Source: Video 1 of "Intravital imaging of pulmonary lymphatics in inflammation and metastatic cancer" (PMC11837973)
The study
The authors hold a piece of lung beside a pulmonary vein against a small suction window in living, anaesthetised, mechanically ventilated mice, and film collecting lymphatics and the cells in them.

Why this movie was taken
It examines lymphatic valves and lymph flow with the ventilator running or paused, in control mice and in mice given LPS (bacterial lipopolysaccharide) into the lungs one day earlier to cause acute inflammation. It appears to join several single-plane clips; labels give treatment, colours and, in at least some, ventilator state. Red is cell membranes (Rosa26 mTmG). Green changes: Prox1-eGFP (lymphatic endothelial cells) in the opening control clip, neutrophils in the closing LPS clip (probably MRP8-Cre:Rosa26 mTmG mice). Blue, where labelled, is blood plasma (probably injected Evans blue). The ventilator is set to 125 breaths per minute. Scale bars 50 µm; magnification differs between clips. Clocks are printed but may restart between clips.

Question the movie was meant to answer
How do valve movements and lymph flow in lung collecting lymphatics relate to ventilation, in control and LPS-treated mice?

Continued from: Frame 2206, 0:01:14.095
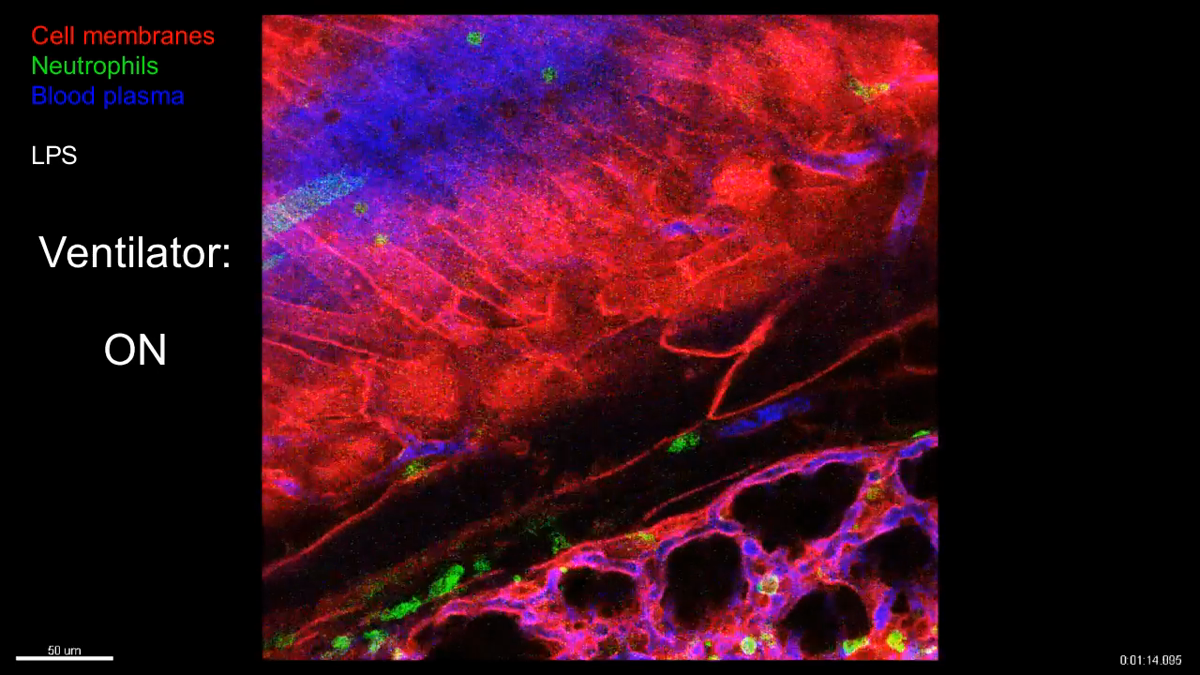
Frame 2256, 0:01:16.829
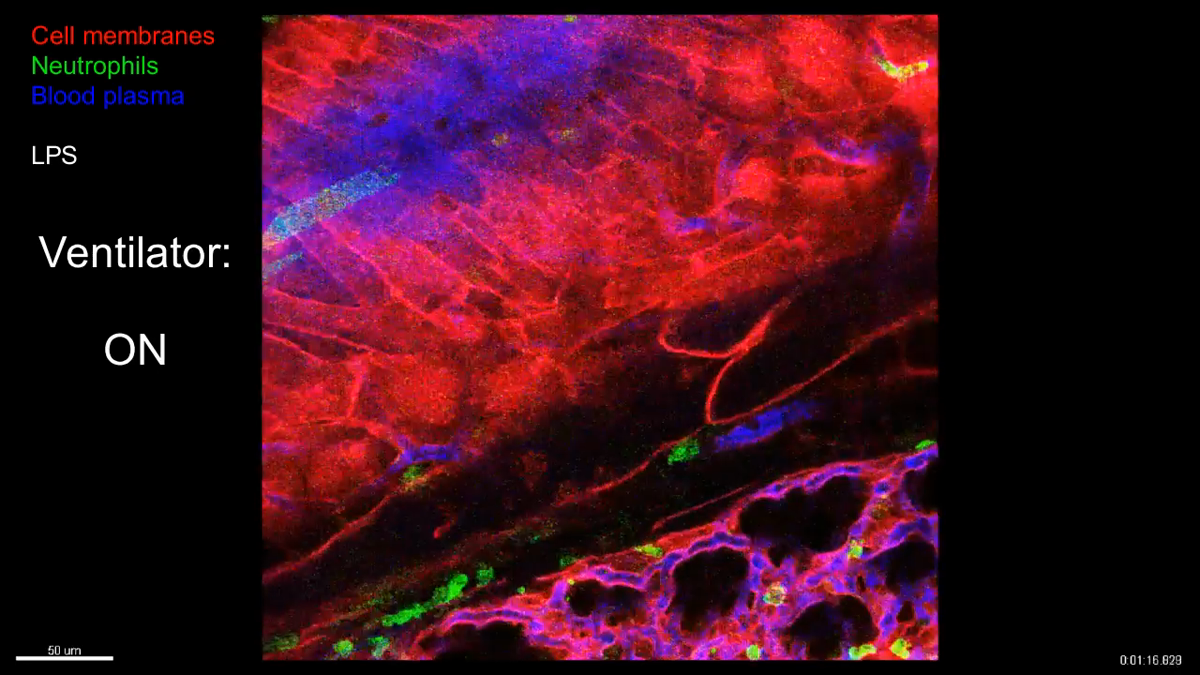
The inflamed lymphatic's valve keeps opening with the breath and passes another cell. A neutrophil-label-negative cell lies just upstream of the leaflets near 0:01:14.9. At about 0:01:15.4 the leaflets are straight and parted and a similar cell lies just beyond them, and a fifth of a second later it is further downstream. The cell is probably the same one, carried through by the forward stroke. Around this opening the leaflets bow and join, with intermediate straight shapes, so back-pressure returns quickly once the stroke ends. The last moments show one more swing from nearly straight to deeply bowed.

The plasma-filled vessel beside the valve is dimmest when the leaflets straighten, since both follow one tissue movement.

In the probable vein, two neutrophils advance side by side along the vessel at about 20 to 30 µm per second, on top of the back-and-forth shift of the tissue. That is far slower than expected of free cells in venous blood, so they are probably rolling on the wall. The neutrophils beside the lymphatic again do not travel, which fits cells lodged in tissue.

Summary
Lung collecting lymphatics carry fluid and leukocytes away, using bicuspid endothelial valves as passive one-way gates. Leaflets bow and seal when downstream pressure exceeds upstream pressure, and straighten or part when that difference falls or reverses.

In the control vessel, the Prox1-eGFP-positive leaflets opened and closed about 1.8 times a second with the ventilator running, at the same rhythm as the lung and near the set breathing rate. When ventilation stopped at about 0:00:38 they halted narrowly parted and stayed so for about ten seconds. They snapped shut at 0:00:48, just before the lung visibly moved again, and then resumed the rhythm.

In the LPS clip, the ventilated valve beat at the same rate, and label-negative cells in the lymph moved through it in forward jumps of about 40 to 50 µm around the openings, stalling or drifting back between them. In the pause from about 0:00:42 the leaflets slowly straightened and stayed unloaded. A clump of cells still travelled along the lumen toward the valve from 0:00:58, at about 0.1 mm per second. Breath-driven beating returned by 0:01:04.

Strong wall pumping was not evident. In other work, lung collectors lack smooth muscle [PMC10043242], so outside forces, mainly breathing and fluid inflow, probably drive these valves.

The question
The movie answers much of it. Ventilation drives the valve's rhythm in both clips, because the beat is present with breathing and lost in the pause. Both valves stay unloaded, not sealed, while breathing is stopped. After LPS, cells show that lymph flow is pulsatile with ventilation and continues without it, which supports the authors' annotation that flow does not depend on ventilation. Breathing can still modulate it: in another clip of the study (Video 2), the authors mark leukocytes moving faster at higher tidal volume.

Flow in the control is not shown, because its lymph is unlabelled and carries no visible cells. With one vessel per condition, and one cell clump followed in the pause, an LPS effect on flow is not established.

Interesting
1. *Flow without breaths.* The clump advances in uneven steps during the pause, at a speed similar to the net speed of about 70 µm per second of a cell followed under ventilation. Fluid inflow from leaky capillaries, perhaps with the heartbeat, could drive it. Confidence is high for the movement, low for the cause. Test with ECG recorded alongside cell tracking, pacing the heart in pauses, and a lymph tracer in control mice.

2. *Neutrophils gather beside the lymphatic but few are in it.* Here they line the outer wall and stay put, while the cells seen passing the valve are label-negative. Entry is not barred: in another clip (Video 4) from what appears to be the same site, a labelled neutrophil is carried in the lymph past the valve. In inflamed skin, neutrophils leave through lymphatics using CD11b and CXCR4 but not CCR7 [PMC4479041]. Confidence is moderate for position, low for mechanism. Test by counting entries while blocking CD11b or CXCR4.

3. *A valve that stops half open.* The control leaflets stay parted as the lung slowly empties, then shut within a fifth of a second as ventilation returns. Closure may need a pressure swing rather than low lung volume. Confidence is moderate, from one pause. Test with repeated pauses held at different lung volumes.

